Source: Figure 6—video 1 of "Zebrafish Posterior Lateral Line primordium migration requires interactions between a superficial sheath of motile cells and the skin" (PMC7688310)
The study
The authors film the primordium, a group of about 100–150 cells that migrates along the trunk of the living zebrafish embryo between the overlying skin and the underlying somites, and test what the skin does in this migration.

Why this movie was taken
It compares two surfaces of the primordium in three conditions. Top row: superficial surface, next to the skin or where the skin had been. Bottom row: basal surface, facing the underlying tissue. Columns, left to right: intact skin; skin removed over the primordium with a tungsten needle ("skinned"); skin removed and allowed to heal back before imaging ("skin regrown"). Green is LifeAct-Citrine (F-actin), driven by cxcr4b regulatory elements; magenta is lyn-mScarlet (cell membranes), driven by the cldnb promoter. In the top row the embryos carry both markers; in the bottom row only transplanted donor cells carry green, while host cells carry magenta only. Each panel is a Z-projection of processed Airyscan confocal images. The printed clock runs from 0 to 145 s, with about 5 s between distinct frames. Scale bars 10 µm.

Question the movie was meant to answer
How do the shape and actin activity of cell edges on the superficial and basal surfaces compare when the skin is intact, removed or regrown?

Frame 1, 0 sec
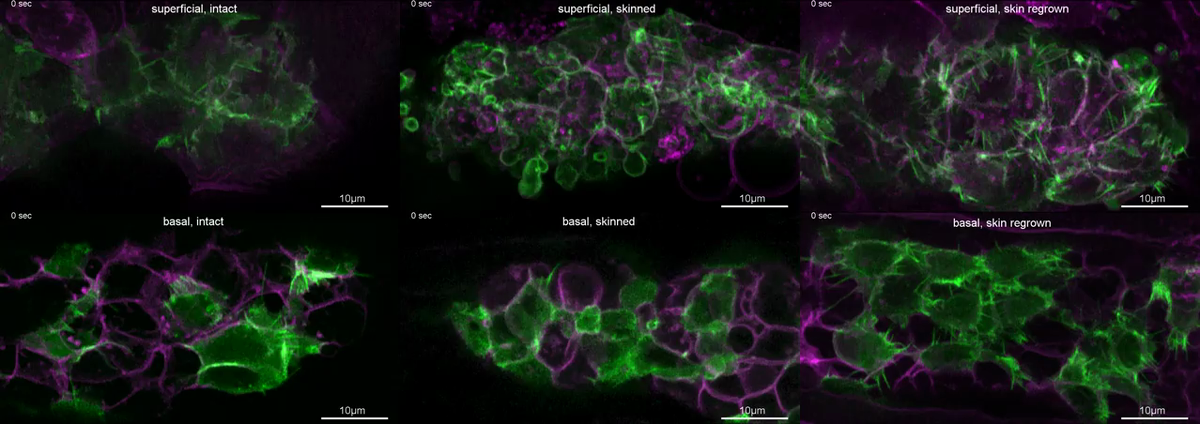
The lateral line primordium is a cohesive group of cells that crawls along the flank, squeezed between skin and somites. Other work shows that its cells read a self-generated Cxcl12a gradient through Cxcr4b, but guidance also needs traction: actin polymerisation pushes protrusions forward, and adhesion lets contractile force move the cell body. Removing the skin tests whether this covering supports protrusion, on the surface it touches and on the opposite one.

Under intact skin, superficial cells carry a fine F-actin meshwork with short spikes along their edges. Basally, mosaic LifeAct labelling assigns protrusions to individual donor cells, which are spread and angular with F-actin-rich edges and bundles, so both surfaces look equipped to crawl. Without skin, superficial cells are rounded and bear spherical, F-actin-rimmed bulges resembling blebs, where pressure pushes out membrane that then acquires a cortex. Basal cells are also rounder, with few spikes, suggesting the effect reaches through the tissue. Under regrown skin, straight filopodia-like bundles abound on both surfaces, and large rounded bulges are scarce.

Lost contact or confinement could explain the rounding; so could needle damage or osmotic stress, though the regrown state argues against lasting injury. One frame cannot show whether the bulges are growing, retracting or static.

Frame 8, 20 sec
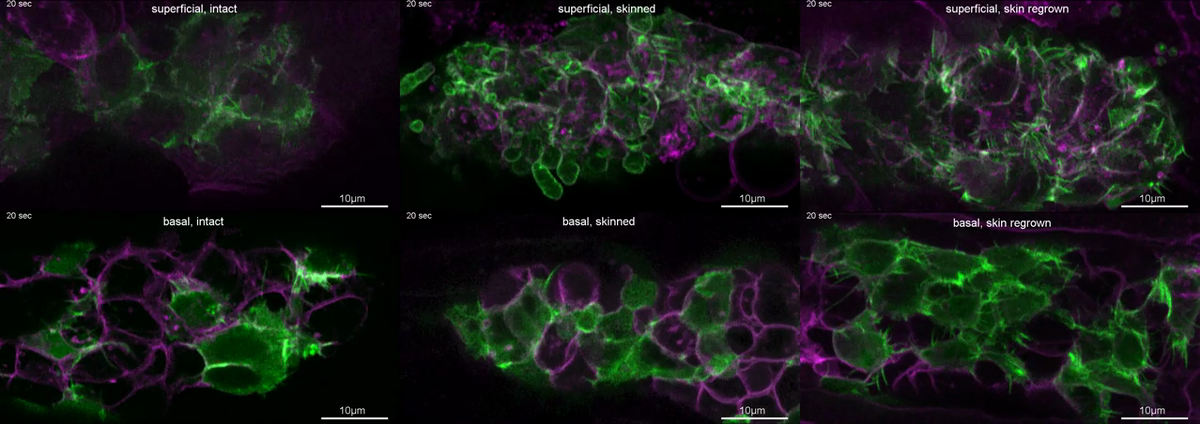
The cells are turning over their edge actin within seconds, while the cell bodies barely move. In the skinned primordium, the superficial bulges are active rather than static: a finger at the margin, already about 6–7 µm long at 0 s, straightens and swings sideways while its diffuse F-actin resolves into a sharp rim by 10 s, and a rounder bulge comes to lie against it. At one end of the tissue another finger extends into view, its tip at first outlined by the membrane marker with little F-actin. Membrane ahead of actin at a growing tip fits a bleb, perhaps driven by cytoplasmic pressure and local cortical weakening; myosin activity is not shown. The basal cells there stay rounded and change little.

Under regrown skin, superficial actin bundles pivot and regroup. Near the front, a broad F-actin-rich patch fills in among spikes, suggesting a sheet-like, probably branched-actin protrusion. Under intact skin, a basal donor cell loses an upright bundle and the front protrusion narrows. So covered cells remodel spikes and sheets, whereas exposed superficial cells remodel bulges, which argues against simple loss of actin activity.

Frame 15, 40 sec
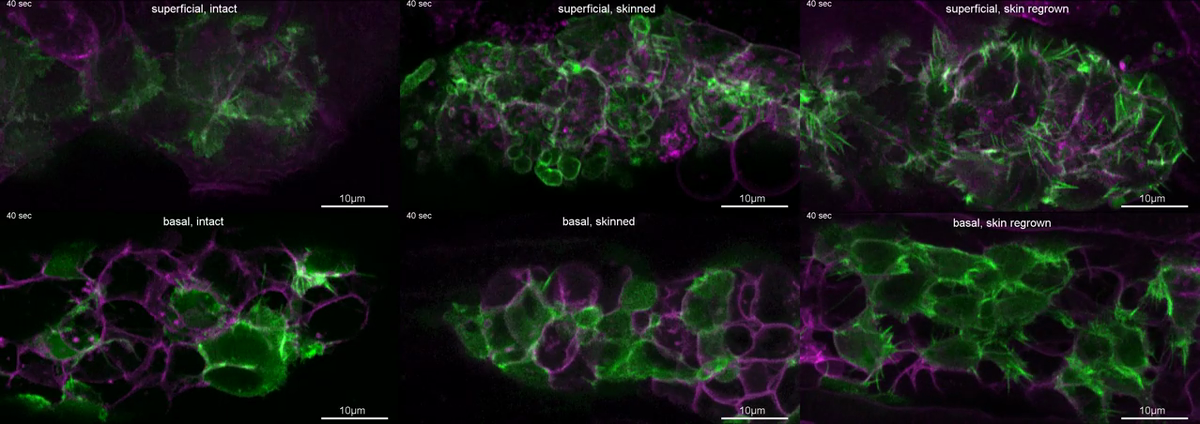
The exposed cells now show the retraction half of a bleb cycle. In the skinned primordium, the marginal finger shortens steadily, from about 6 µm at 20 s to about 4 µm at 40 s, packing against rounded neighbours, and its F-actin rim looks brighter as it draws in. At the opposite margin a round bulge swells until about 30 s, then shrinks within a thickening F-actin rim. That order fits a bleb that assembles a contractile cortex and is pulled back; in other cells myosin II is thought to do this, but it is not labelled here. Small rounded bulges also become clearer over a cell further inside, so blebbing is not confined to the margin. The basal cells beneath stay rounded and nearly still.

Under regrown skin, a straight F-actin bundle appears near the front by 25 s and lengthens, while the sheet-like patch persists but becomes edged by straight bundles. This probably reflects parallel filaments bundling within or beside a branched network. Under intact skin, superficial cells rearrange their mesh into a small spread fan with fine spikes, and basal front spikes splay. Covered cells thus keep rebuilding protrusions suited to crawling, though none shows clear net advance yet.

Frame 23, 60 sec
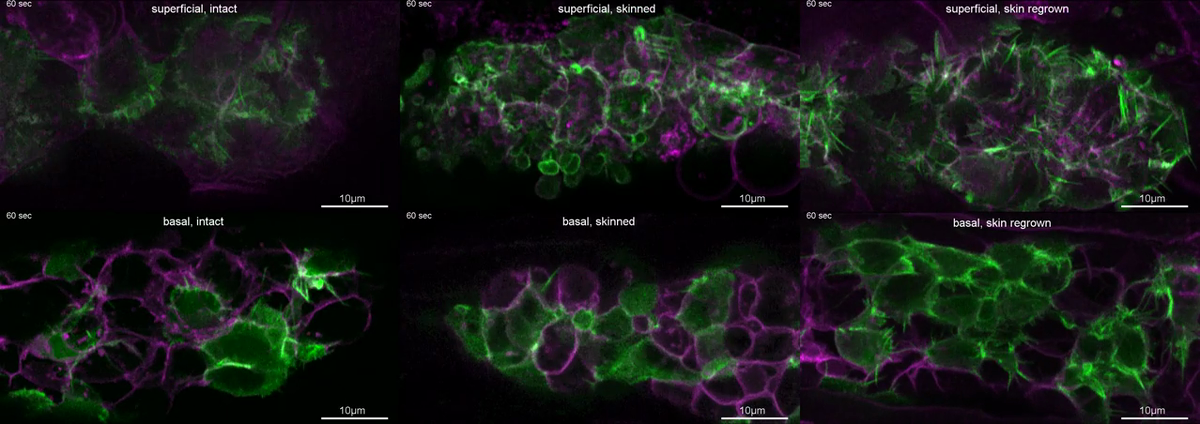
The exposed cells appear to restart the bleb cycle while older bulges withdraw. In the skinned primordium, the compact marginal cluster loosens into separate rounded bulges. From about 50 s a new one projects beyond them, reaching nearly 4 µm across by 60 s with a fainter F-actin rim, as expected if membrane expands before its cortex is rebuilt. Meanwhile, the finger at the end of the tissue dims as a small membrane-outlined bulge forms at its tip, and the rosette over the inner cell becomes less distinct. Neighbouring blebs are thus out of phase, suggesting local control of cortex or pressure. The basal cells beneath still barely change.

Under regrown skin, assembly and loss run side by side: a straight F-actin bundle near the front lengthens and brightens, while a curved bundle along an inner cell boundary shortens and fades. Under intact skin, superficial fans keep their fine spikes. One basal front spike grows long while those beside it converge. A large donor cell loses some F-actin at its front edge as the bundle already lying across it brightens by about 40%, perhaps a shift from protrusion to contraction.

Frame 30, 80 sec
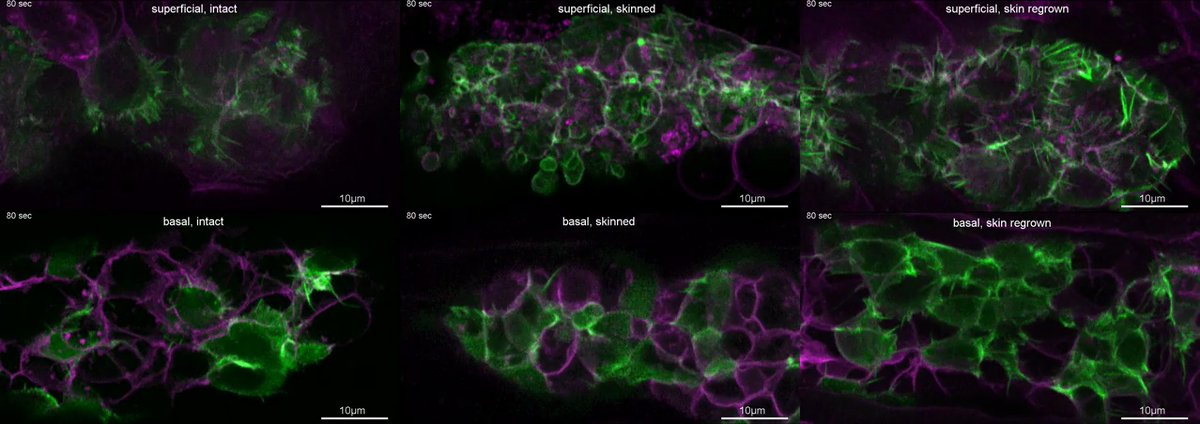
The exposed cells appear to be rebuilding cortex beneath membrane they have already pushed out. In the skinned primordium, the bleb that projected with a faint rim at 60 s keeps its size until about 75 s, gains F-actin along its outline, and by 80 s is just beginning to shrink. This supports the expected order of membrane first, cortex second. Its neighbour lengthens to about 5 µm, and near one end of the tissue another bleb emerges at 75–80 s, again membrane-rich and poor in F-actin, so new cycles start while others turn over. The basal cells remain rounded, but a small F-actin-rimmed profile wedged between them changes shape, so limited bulging may occur there too.

Under regrown skin, actin assembly shifts along the front: from about 65 s one cell's margin builds a dense fan of parallel bundles, while the nearby upright pair separates at one end into a V. The bundles probably pivot on anchored or converging bases.

Under intact skin, the bundle across the large basal donor cell persists almost undimmed without visible cell shortening, so stable bundling fits better than strong contraction. F-actin at the cell's front edge curls into a small loop, and the front spikes condense further into a compact tuft.

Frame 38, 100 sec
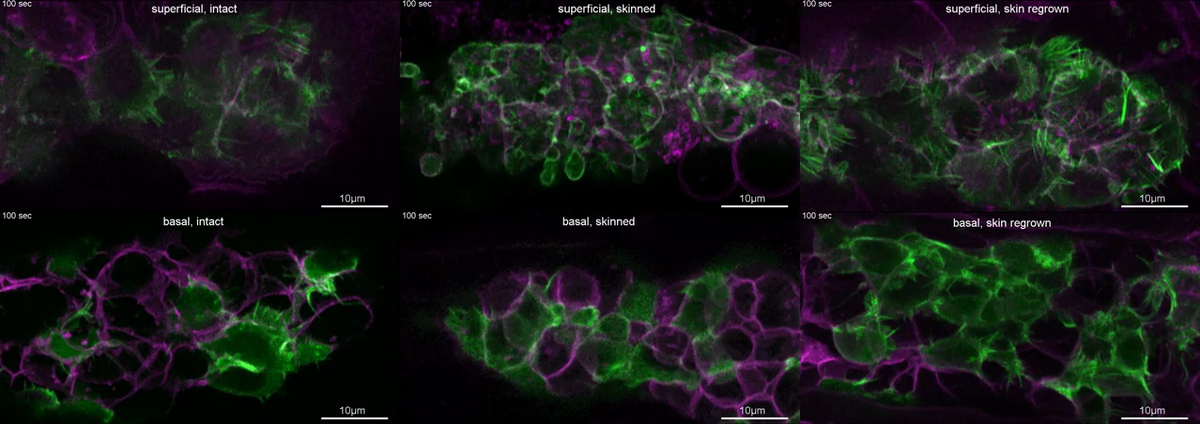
The covered cells are opening new sites of actin assembly while older ones decline. Under regrown skin, a comb of short parallel F-actin bundles appears at a junction between inner superficial cells by about 90 s and is denser by 100 s, so protrusive activity is not limited to the front margin. The V-shaped pair gradually resolves into one dominant bundle, through loss or merging of its other arm, while the bright base of the front fan fades and its spikes persist.

Under intact skin, the bundle across the large basal donor cell persists throughout, again without obvious shortening, so it is a durable structure beside fast-changing edge spikes. The front tuft loosens into a broader protrusion.

In the skinned primordium, neighbouring blebs are at different stages. The one that expanded by 60 s narrows steadily behind its F-actin rim, whereas the neighbour beside it stays about 4–5 µm long despite a bright rim, so a cortex alone does not ensure prompt retraction. Near one end, the bleb that emerged at 75–80 s swells to about 3 µm by 90 s with a membrane-rich outline, then gains F-actin by 100 s. Basal cells remain rounded, with little protrusion.

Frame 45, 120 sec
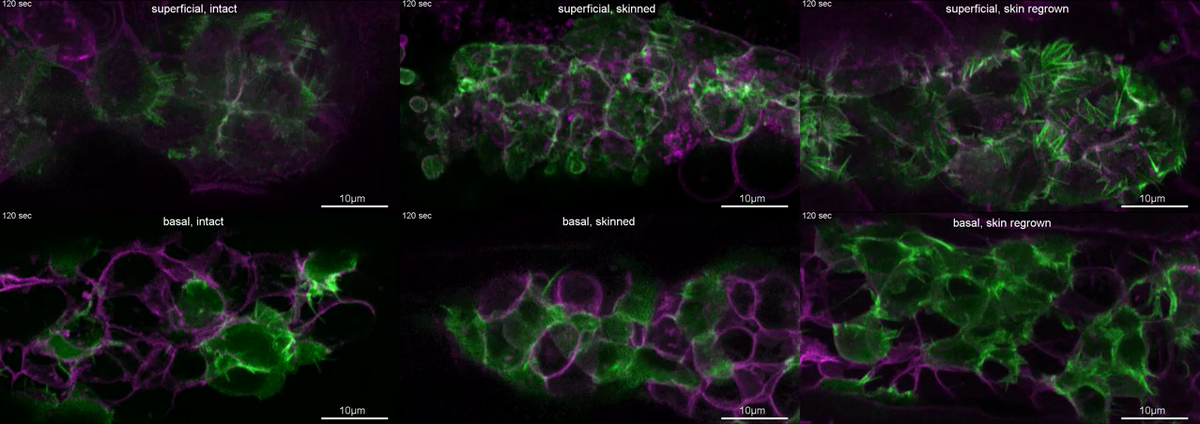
The covered cells are converting diffuse actin into discrete bundles. Under regrown skin, a soft, curved F-actin patch in a superficial cell behind the front breaks up from about 105 s, and by 110–120 s straight spikes occupy its place. Filaments of a sheet-like network are probably being gathered into parallel bundles, although new polymerisation could contribute. New bundles also zigzag across a neighbouring cell, while the once-dominant upright bundle thins and the junctional comb draws into a crossing cluster, so activity is redistributed rather than lost.

Under intact skin, the bundle across the large basal donor cell dims slightly but remains at 120 s, with finer strands branching from one end, while short F-actin spikes turn over at the cell's edge.

In the skinned primordium, the bleb that expanded by 60 s is reduced to a small remnant, completing a sequence of expansion, cortex assembly and retraction over about 70 s. Its longer-lived neighbour now shortens too, crumpling within its F-actin rim. Near one end, a rounded membrane-outlined profile appears at 110 s and gains an F-actin rim by 120 s, so blebbing continues locally. The basal cells stay rounded and largely quiet.

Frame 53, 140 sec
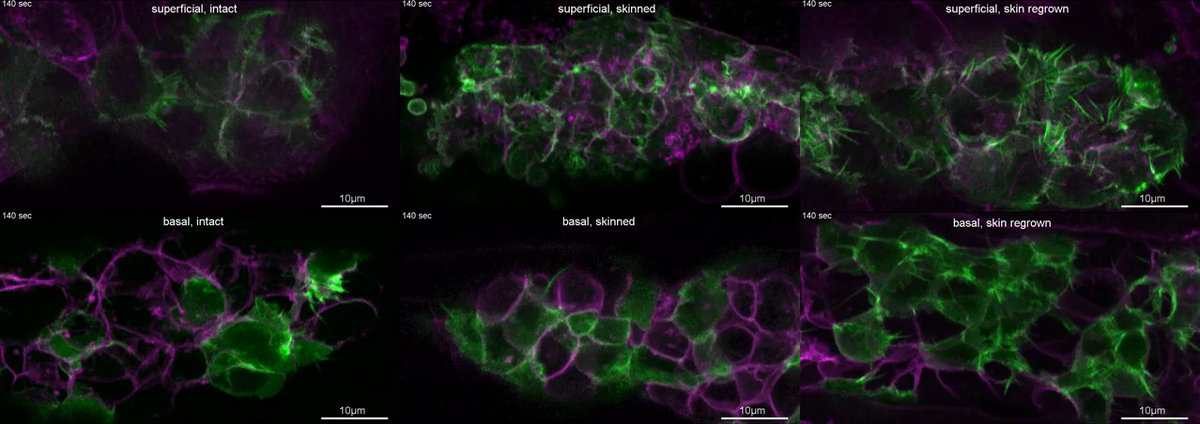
The covered cells are dismantling dense actin arrays while keeping individual bundles. Under regrown skin, the broad superficial fan along the flank margin loosens from about 130 s, leaving separate, splayed spikes by 140 s. The long upright bundle near the front bends, shortens and is lost, as F-actin at the neighbouring tip cell gathers into a compact patch. Disassembly probably frees actin for new sites, though monomer flow is not visible. The junctional cluster persists, so turnover is locally controlled.

Under intact skin, one superficial cell's row of spikes collapses into a small pointed tuft. The bundle across the large basal donor cell dims and thins into several strands, while F-actin gathers into a bright patch at the cell's front edge, again without clear shortening.

In the skinned primordium, most older marginal blebs shrink or fade, but a new membrane-outlined bulge with little F-actin emerges at the same margin from about 130 s, and a rounded F-actin-rimmed profile stands out further inside. Blebbing is therefore still restarting. Basally, two compact donor profiles flatten against each other into more angular outlines, and the end cell holds a single thin spike. Exposure thus seems to change the type of superficial protrusion, and to slow, rather than abolish, basal remodelling.

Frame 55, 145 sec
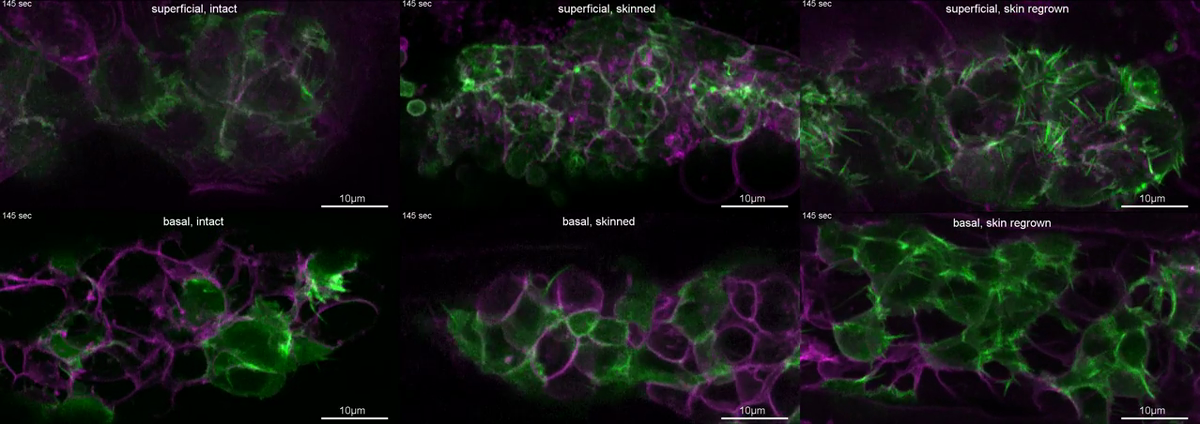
The covered cells keep remodelling individual bundles over these last 5 s, with no change in protrusion type on either surface. Under regrown skin, the inner junctional cluster is now dominated by two diverging F-actin bundles, while the long bundles in the cell just ahead persist almost unchanged. Some bundles therefore outlast the turnover around them, probably through crosslinking or anchorage. Under intact skin, the pointed superficial tuft softens, while basal donor cells remain spread with F-actin-rich edges.

In the skinned primordium, superficial cells keep their rounded, F-actin-rimmed profiles, and the newest marginal bulge is still extended. Basal cells stay compact and mostly smooth-edged, apart from a lone spike on the end cell, so neither surface recovers within this recording. Skin probably provides adhesion, confinement or both, supporting crawling-type protrusions on the surface it touches and, indirectly, on the opposite one. The regrown state argues against irreversible needle damage, but it cannot separate contact from confinement or exclude a temporary wound or osmotic effect. Traction and migration speed are not measured here.

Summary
The primordium crawls between skin and somites, and its cells need traction as well as Cxcl12a guidance. Throughout the movie, covered cells remodelled edge actin within seconds while their bodies barely moved. Under intact skin, superficial cells formed spiky fans (clear at 80 s), and spread basal cells kept F-actin-rich edges and front spikes beside a long-lived bundle across one large donor cell. Under regrown skin, straight bundles filled both surfaces. A superficial fan densified from 65 s, a junctional comb appeared by 90 s, and a diffuse patch gave way to spikes by 110–120 s.

In the skinned primordium, superficial cells blebbed instead. A marginal finger about 6–7 µm long pivoted until 20 s and shortened to about 4 µm by 40 s. A new bulge appeared at 50 s with a faint rim, reached nearly 4 µm by 60 s, gained F-actin by 80 s and had almost withdrawn by 120 s. Blebs elsewhere ran the same sequence out of phase, and new ones were still forming at 130–140 s. This fits pressure-driven expansion, cortex assembly and probably myosin-driven retraction; in other cells expansion takes about 10–30 s and retraction 1–2 min (PMC4632591). Basal cells stayed compact and poor in protrusions to 145 s, though they slowly changed shape. Skin therefore probably supplies adhesion, confinement or both, sustaining crawling-type protrusions on both surfaces.

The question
With intact skin, both surfaces have spread, angular edges with dynamic spikes, fans and bundles. Without skin, superficial edges are rounded and bleb actively, whereas basal edges are mostly rounded with few protrusions and remodel more slowly. With regrown skin, both surfaces again bear abundant straight protrusions, with few large bulges. The 0 s and 80 s frames show the contrast best, the 40–120 s frames show bleb turnover, and 145 s shows that it lasts.

The movie answers the descriptive question clearly, although apparently from one example per panel and without measurements. It answers the cause only partly: regrowth argues against irreversible damage but cannot separate contact, confinement and temporary wound or osmotic effects. In the study's skin-healing recording, cells already under the returning skin extend crawling-type protrusions while exposed cells of the same primordium still bleb, which favours a local effect of cover over a whole-embryo one. Migration is not measured here; in another of the study's recordings, a bared primordium advances little until skin covers it.

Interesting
1. Superficial cells under regrown skin seem to carry more and longer F-actin bundles than those under intact skin (0, 120 and 145 s). Healing skin may overstimulate protrusion, or expression and imaging depth may differ. Confidence is low to moderate. Counting bundles in many embryos at set times after healing, normalised to LifeAct level, would test this.

2. Skin loss makes the superficial surface bleb but mostly quietens the basal one. Remaining basal contact may restrain blebs, or reduced tissue tension may weaken basal adhesion. I am fairly confident of the difference, but not of its cause. Imaging myosin II and talin on both surfaces, then covering skinned primordia with inert or adhesive gel, could separate confinement from adhesion.

3. F-actin-rimmed bodies that look separate from the skinned tissue near one end are active (0–145 s): a finger extends, buds a new bulge at its tip from 55 s and dims, and another profile appears at 110 s as membrane before gaining an F-actin rim. They are therefore more likely blebs joined to cells outside the imaged volume than inert debris, although living fragments are possible. Confidence is moderate. Full-depth imaging with a death marker and a nuclear label would distinguish these.

